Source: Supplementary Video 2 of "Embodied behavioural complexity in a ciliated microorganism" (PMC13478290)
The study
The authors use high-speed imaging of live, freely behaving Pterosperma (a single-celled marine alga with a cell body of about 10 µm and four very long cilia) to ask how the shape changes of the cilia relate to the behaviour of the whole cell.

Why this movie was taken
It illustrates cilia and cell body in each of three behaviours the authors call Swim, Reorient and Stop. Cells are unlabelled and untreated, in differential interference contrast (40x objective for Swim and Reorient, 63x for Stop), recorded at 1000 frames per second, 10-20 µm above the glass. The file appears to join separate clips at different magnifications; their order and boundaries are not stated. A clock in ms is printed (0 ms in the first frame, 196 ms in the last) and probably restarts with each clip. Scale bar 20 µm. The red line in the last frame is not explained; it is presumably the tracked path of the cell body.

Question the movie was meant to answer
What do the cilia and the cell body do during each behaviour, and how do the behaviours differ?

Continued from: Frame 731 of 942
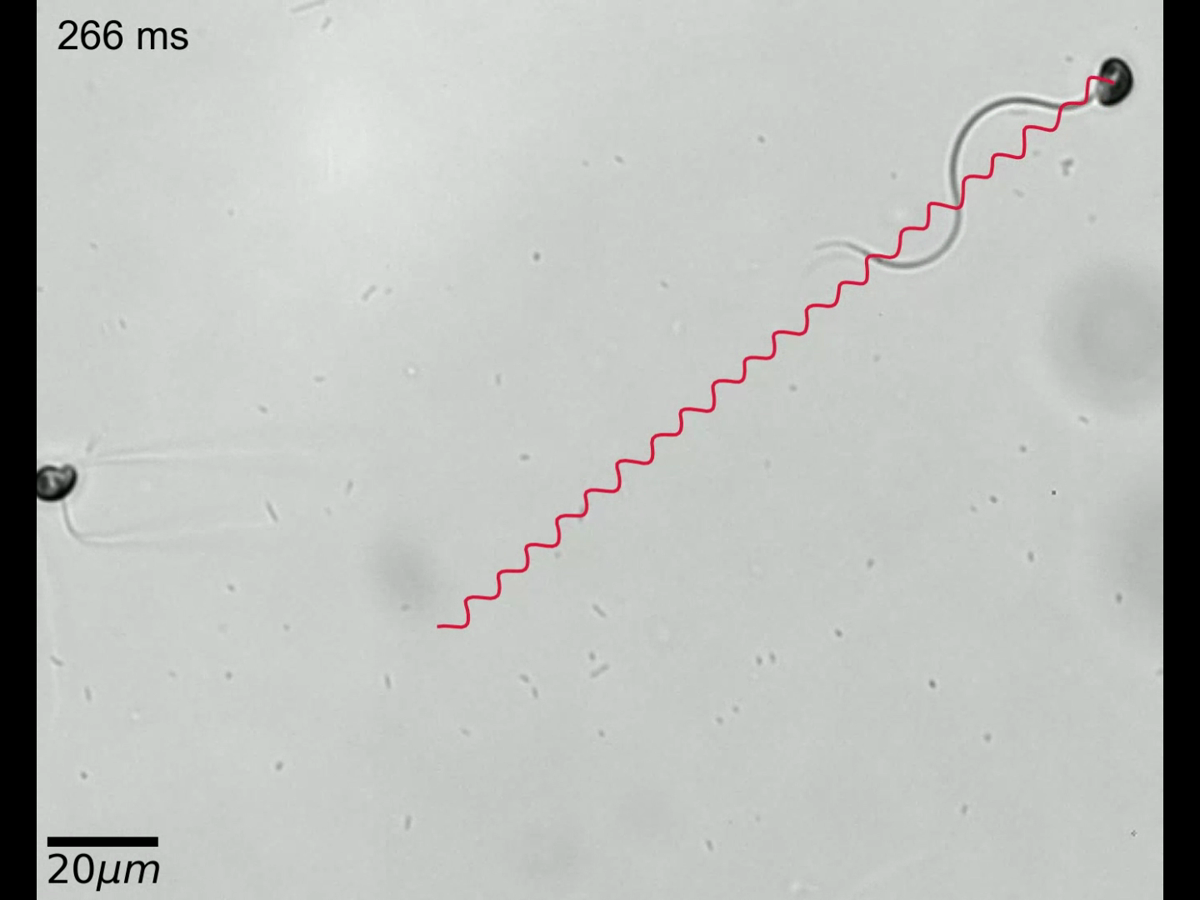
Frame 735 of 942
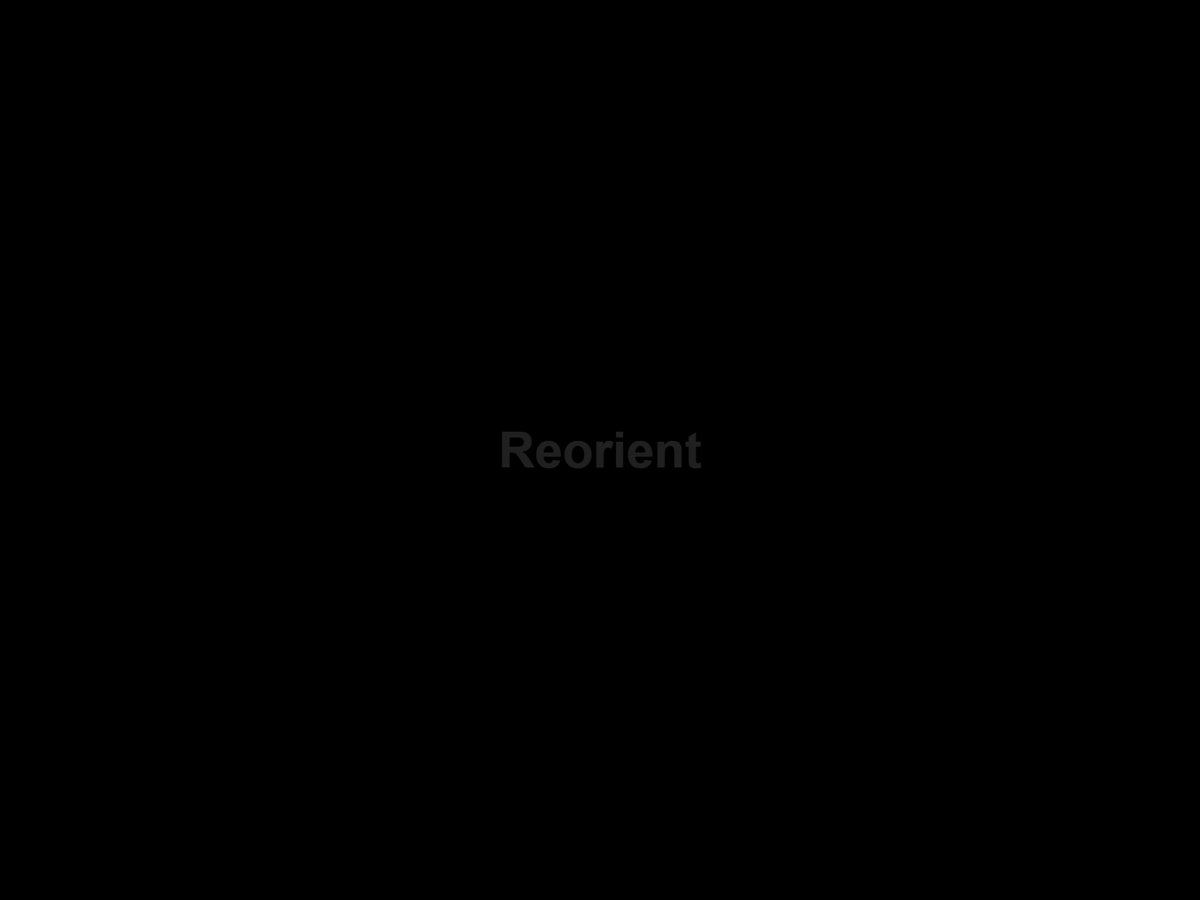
No cell is visible at this moment: the Swim clip has ended and a title announces Reorient. The swimmer was still beating steadily and holding its course when last seen at 266 ms, so the movie does not show it passing from Swim into a turn, and what triggers such a switch remains unknown.

Swim kept its heading because left and right pushes nearly cancelled over each beat. To reorient, a cell must break that balance, since viscosity stops any rotation almost as soon as the torque ends. It could do so by separating the bundled cilia, by bending them unequally or by changing the curvature near their bases. In other flagellates, calcium entry can alter ciliary waveform and turn the cell, and something similar is possible here. The next clip can test the shape changes, but not the signal behind them.

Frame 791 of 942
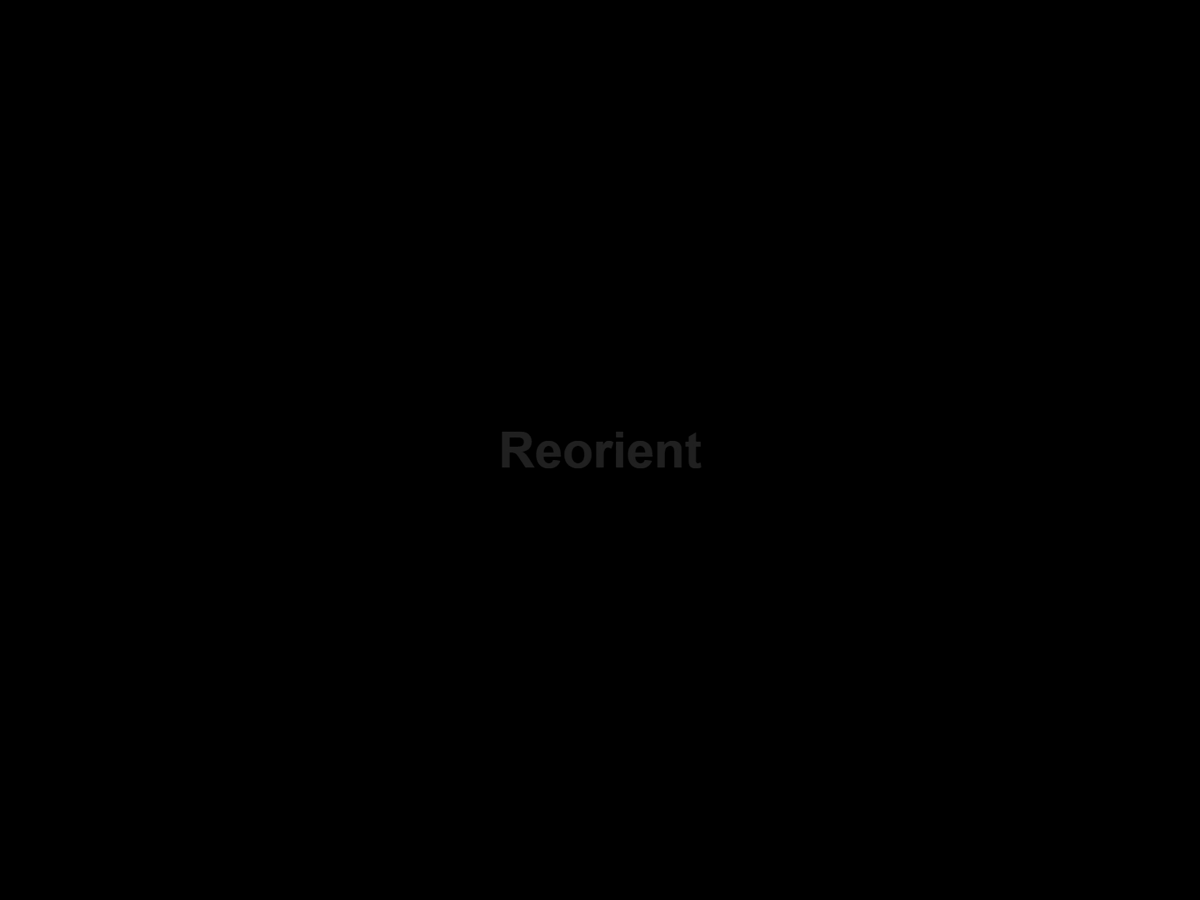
No cell is in view during this interval, only the Reorient title, so the movie adds no evidence about how *Pterosperma* turns. The earlier ideas (separated cilia, unequal bending, altered basal curvature) remain untested.

One expectation can be set beforehand. Thermal rotation of a 7–10 µm body in water should amount to only a degree or two over about 200 ms, and the long cilia would slow it further. A turn of tens of degrees in that time would therefore have to be driven, most probably by the cilia, unless local flow rotated the cell. If the cilia spread or bend unequally as the body rotates, that would support an active change of waveform. If the bundled beat seen in Swim stays intact, a subtler bias in that beat would be more likely.

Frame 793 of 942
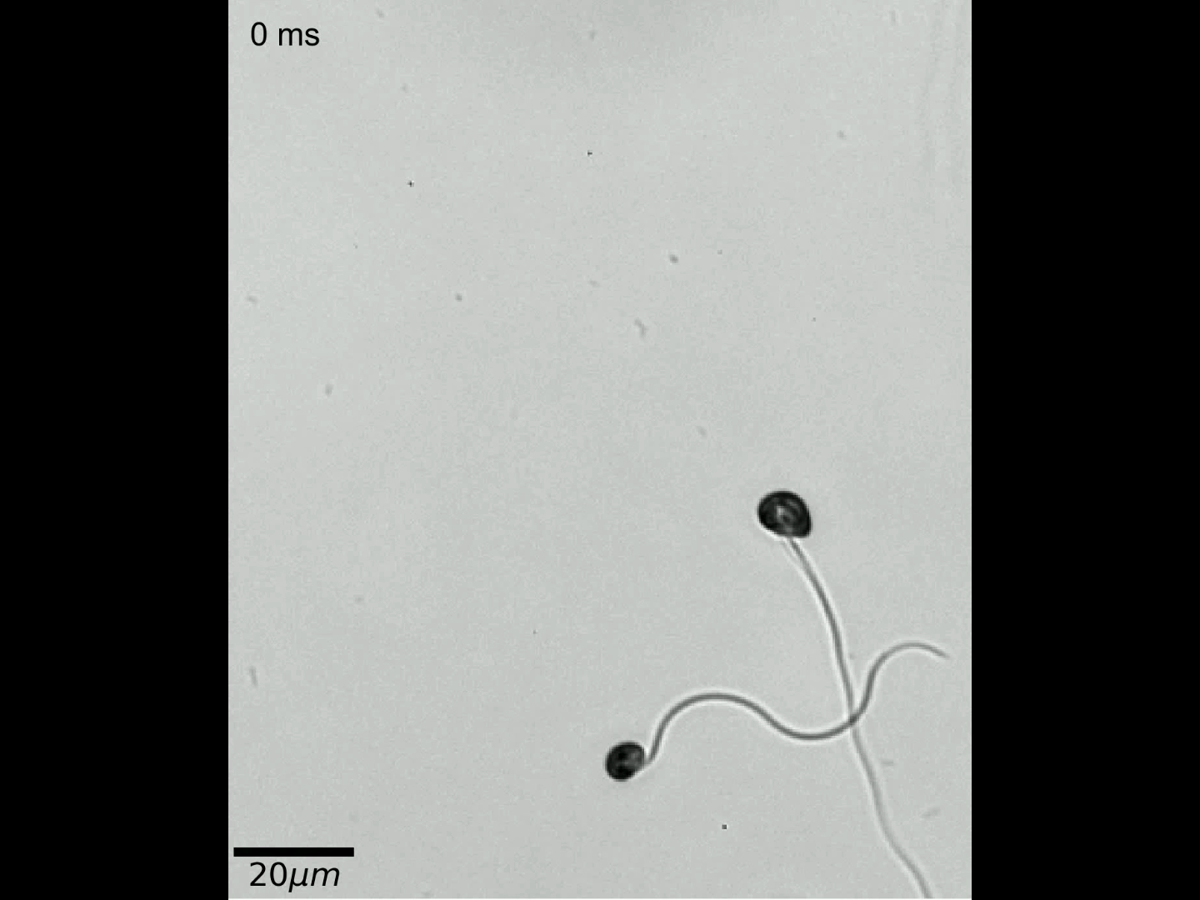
At the start of Reorient, two cells hold their cilia in different shapes, and one frame cannot show which will turn. These are not visibly a continuation of the Swim clip. The smaller cell trails a single thick strand about 65 µm long, with deep alternating bends and successive crests roughly 33 µm apart. This closely matches the bundled, high-amplitude Swim shape, so it is probably swimming or about to.

The larger cell also trails a strand, but its bends are shallow and it extends beyond the field. Close to the body it splits into at least two fine lines, supporting the idea that several cilia lie together. Bundling therefore need not come with large bends: this cell combines joined cilia, as in Swim, with low curvature, nearer to Stop. It could be between behaviours, or beating partly out of the image plane.

The strands cross in projection, so contact or hydrodynamic coupling is possible if they lie at the same depth.

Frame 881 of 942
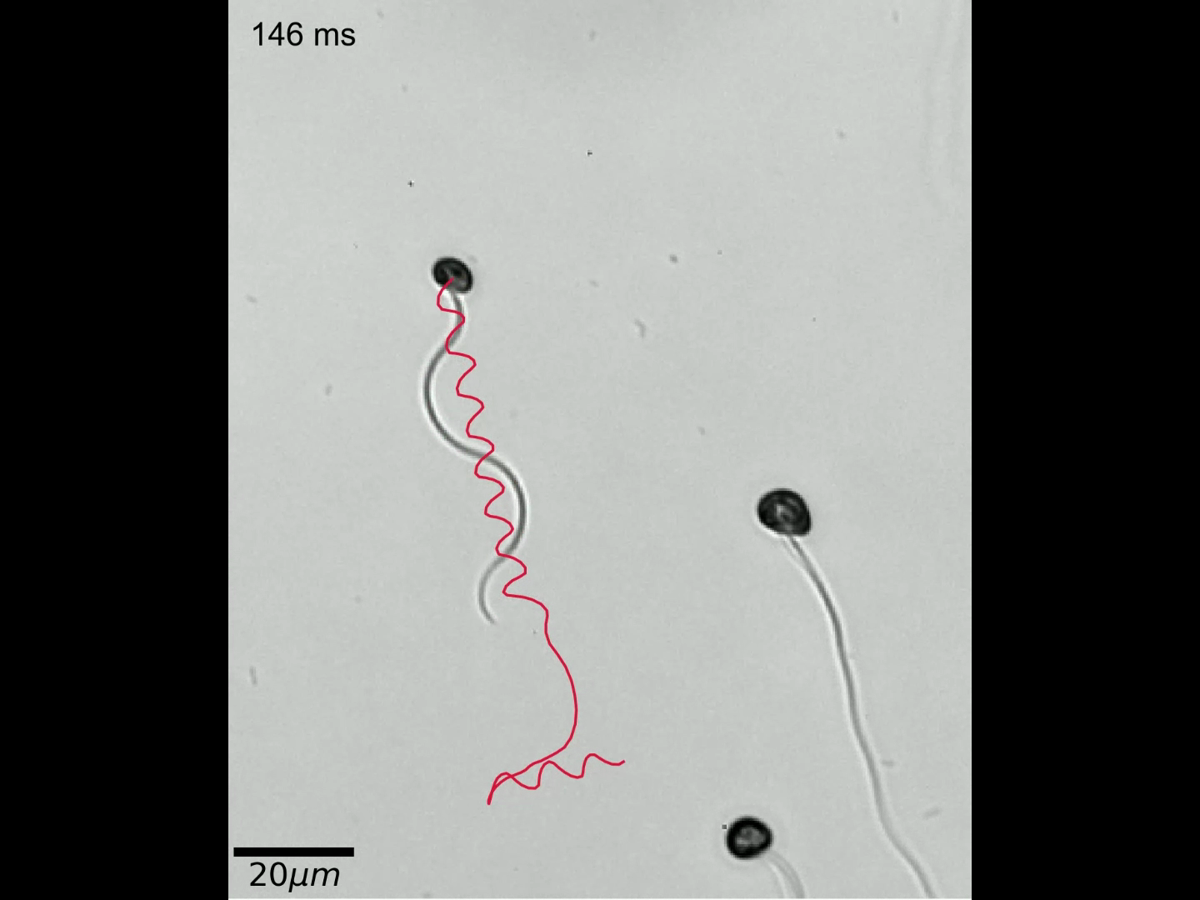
The smaller cell makes an active Reorient by folding its cilia strongly near their base. It swims body-first at about 700 µm/s until roughly 33 ms. By 46 ms the strand hooks around the body, which has flipped to face back along its own trail. The body backtracks, then swings the other way; from 46 to 73 ms it traces about 40 µm of arc and leaves some 90° from its first course. Zigzag swimming then resumes near 100 Hz.

The zigzags vanish during the arc because one large, one-sided bend replaces several alternating ones. It arises at the base by 40 ms, reaches mid-strand near 60 ms and the outer strand by 73 ms, so it travels from base to tip. The strand stays single, supporting altered basal curvature over unbundling.

The larger cell's body stays put, arguing against bulk flow, while slow waves (near 7 Hz) run tipward along its joined cilia, as in Stop. While the swimmer's strand crosses them, these cilia also shake by about 0.7 µm at roughly the swimmer's beat, then quieten as its tip clears near 23 ms. The strands thus probably interact, by contact or flow, and the fold begins about 10 ms later. In the related Pyramimonas octopus, flagella respond to contact after about 10 ms [PMC7616082], so a mechanical trigger is possible but untested.

A third cell enters, rocking about 8 µm side to side near 15 Hz while advancing under 100 µm/s.

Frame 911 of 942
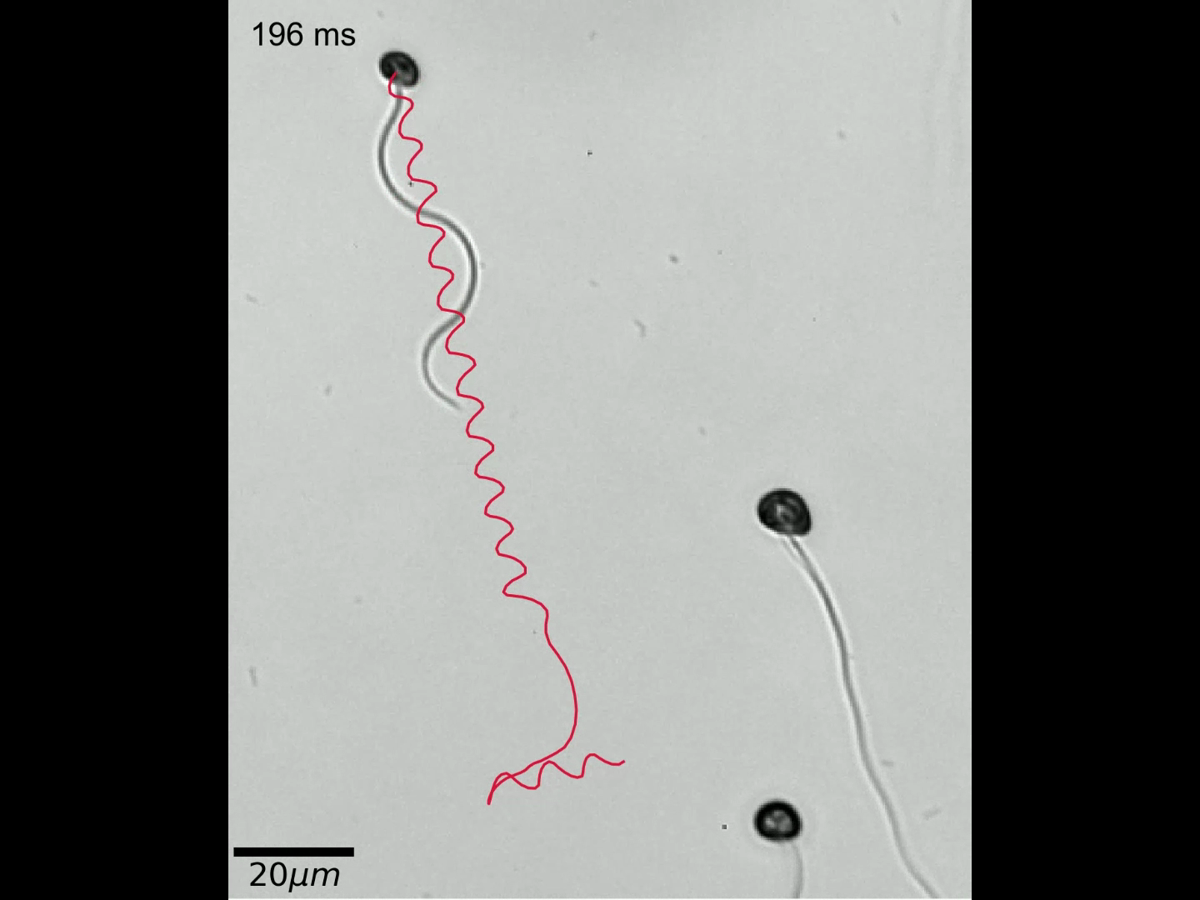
The Reorient is complete: the cell has returned to a steady Swim on its new course, so the strong basal fold was transient. The cell covers about 36 µm in 50 ms (roughly 720 µm/s), heading little changed, with five more zigzags of about 7 µm. The ciliary shape nearly repeats at 153, 163 and 173 ms, and again at 186 and 196 ms, independently supporting a beat near 100 Hz.

Successive shapes 3 ms apart show each new bend arising beside the body and running about 12 µm tipward per step, roughly a third of the 34 µm wavelength. The recovered beat therefore uses base-to-tip waves, the same direction in which the fold left the strand. The strand stays single, so the cell turned without visibly unbundling its cilia.

The larger cell stays put. The third cell completes most of another slow rocking swing, about 8 µm to one side and partly back, and has advanced only slightly. Part of its trailing, gently curved cilia is now in view. Its slow, wide rocking fits neither the still body of Stop nor the fast zigzag of Swim, but with most of the cilia outside the field its behaviour cannot be named.

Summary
*Pterosperma* uses the same long cilia to hold still, advance or turn by changing their arrangement and bending. In cilia generally, dynein-driven sliding creates these bends; because viscosity dominates, motion follows ciliary shape almost immediately.

In Stop (0–496 ms), two sharp cilia hold a wide V with steady basal curvature, and two fainter traces are probably the other two cilia. Shallow waves about 9–12 µm long travel from base to tip at roughly 9–12 Hz, out of step between cilia, but the body shifts only about 0.5 µm.

In Swim (a different cell, 0–266 ms), a single strand, probably several cilia beating together, trails the body in deep base-to-tip bends 35–40 µm long. The body advances at about 600 µm/s, zigzagging near 80 Hz.

In Reorient (another clip, 0–196 ms), a cell swims until about 33 ms. By 46 ms its strand has folded around the body, which faces back along its trail, then swings the other way along an arc as the fold runs tipward. By 73 ms it heads about 90° from its first course and resumes zigzag swimming near 100 Hz. Neither the switching signal nor a Stop–Swim transition is seen.

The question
The movie answers this largely: it distinguishes the behaviours clearly, but not how each of the four cilia acts in the moving cells. In Stop, separated cilia keep rippling shallowly and slowly while the body stays put (frames 211–509). In Swim, a joined strand makes deep alternating bends and pushes the body ahead in a straight zigzag (frames 571–731). In Reorient, a transient one-sided fold near the base replaces that alternation; the body backtracks, arcs and leaves on a new heading (frames 793–911, especially 793–881). Wave direction is base to tip in all three, so amplitude, wavelength, rate and symmetry differ, not direction. Individual cilia within the strand are unresolved, out-of-plane motion is hidden, and each behaviour has essentially one example here, so variation and causes remain open.

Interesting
1. Stopped cilia ripple with waves roughly a third as long as in Swim and nearly ten times slower, and the two sharp cilia differ in rhythm. This could be a low-thrust standby state; Pyramimonas octopus also keeps small flagellar oscillations while stopped [PMC7616082]. I am confident of the rippling and its rate, but not of its function. Thrust calculations and restart recordings could test this.

2. The larger Reorient cell stays in place with joined cilia carrying slow tipward waves (near 7 Hz), so joining and beat amplitude may be controlled separately. Another recording of the study also shows a swimmer coming to rest as its single strand flattens, so splaying is not required for Stop. Confidence is moderate, since motion out of plane is hidden. Multi-plane imaging of labelled cilia, comparing separation with amplitude across many cells, could test this.

3. The turning cell's strand crossed the larger cell's cilia, which shook at about its beat rate until its tip cleared near 23 ms; the fold began about 10 ms later. Contact or flow could trigger reorientation, perhaps through calcium; in Pyramimonas octopus contact with one flagellum can trigger a response after about 10 ms [PMC7616082]. Confidence in the interaction is moderate, in the trigger low: this is one event. Touching cilia with a micropipette during calcium imaging, with and without external calcium, and comparing with turns of isolated cells, could test this.

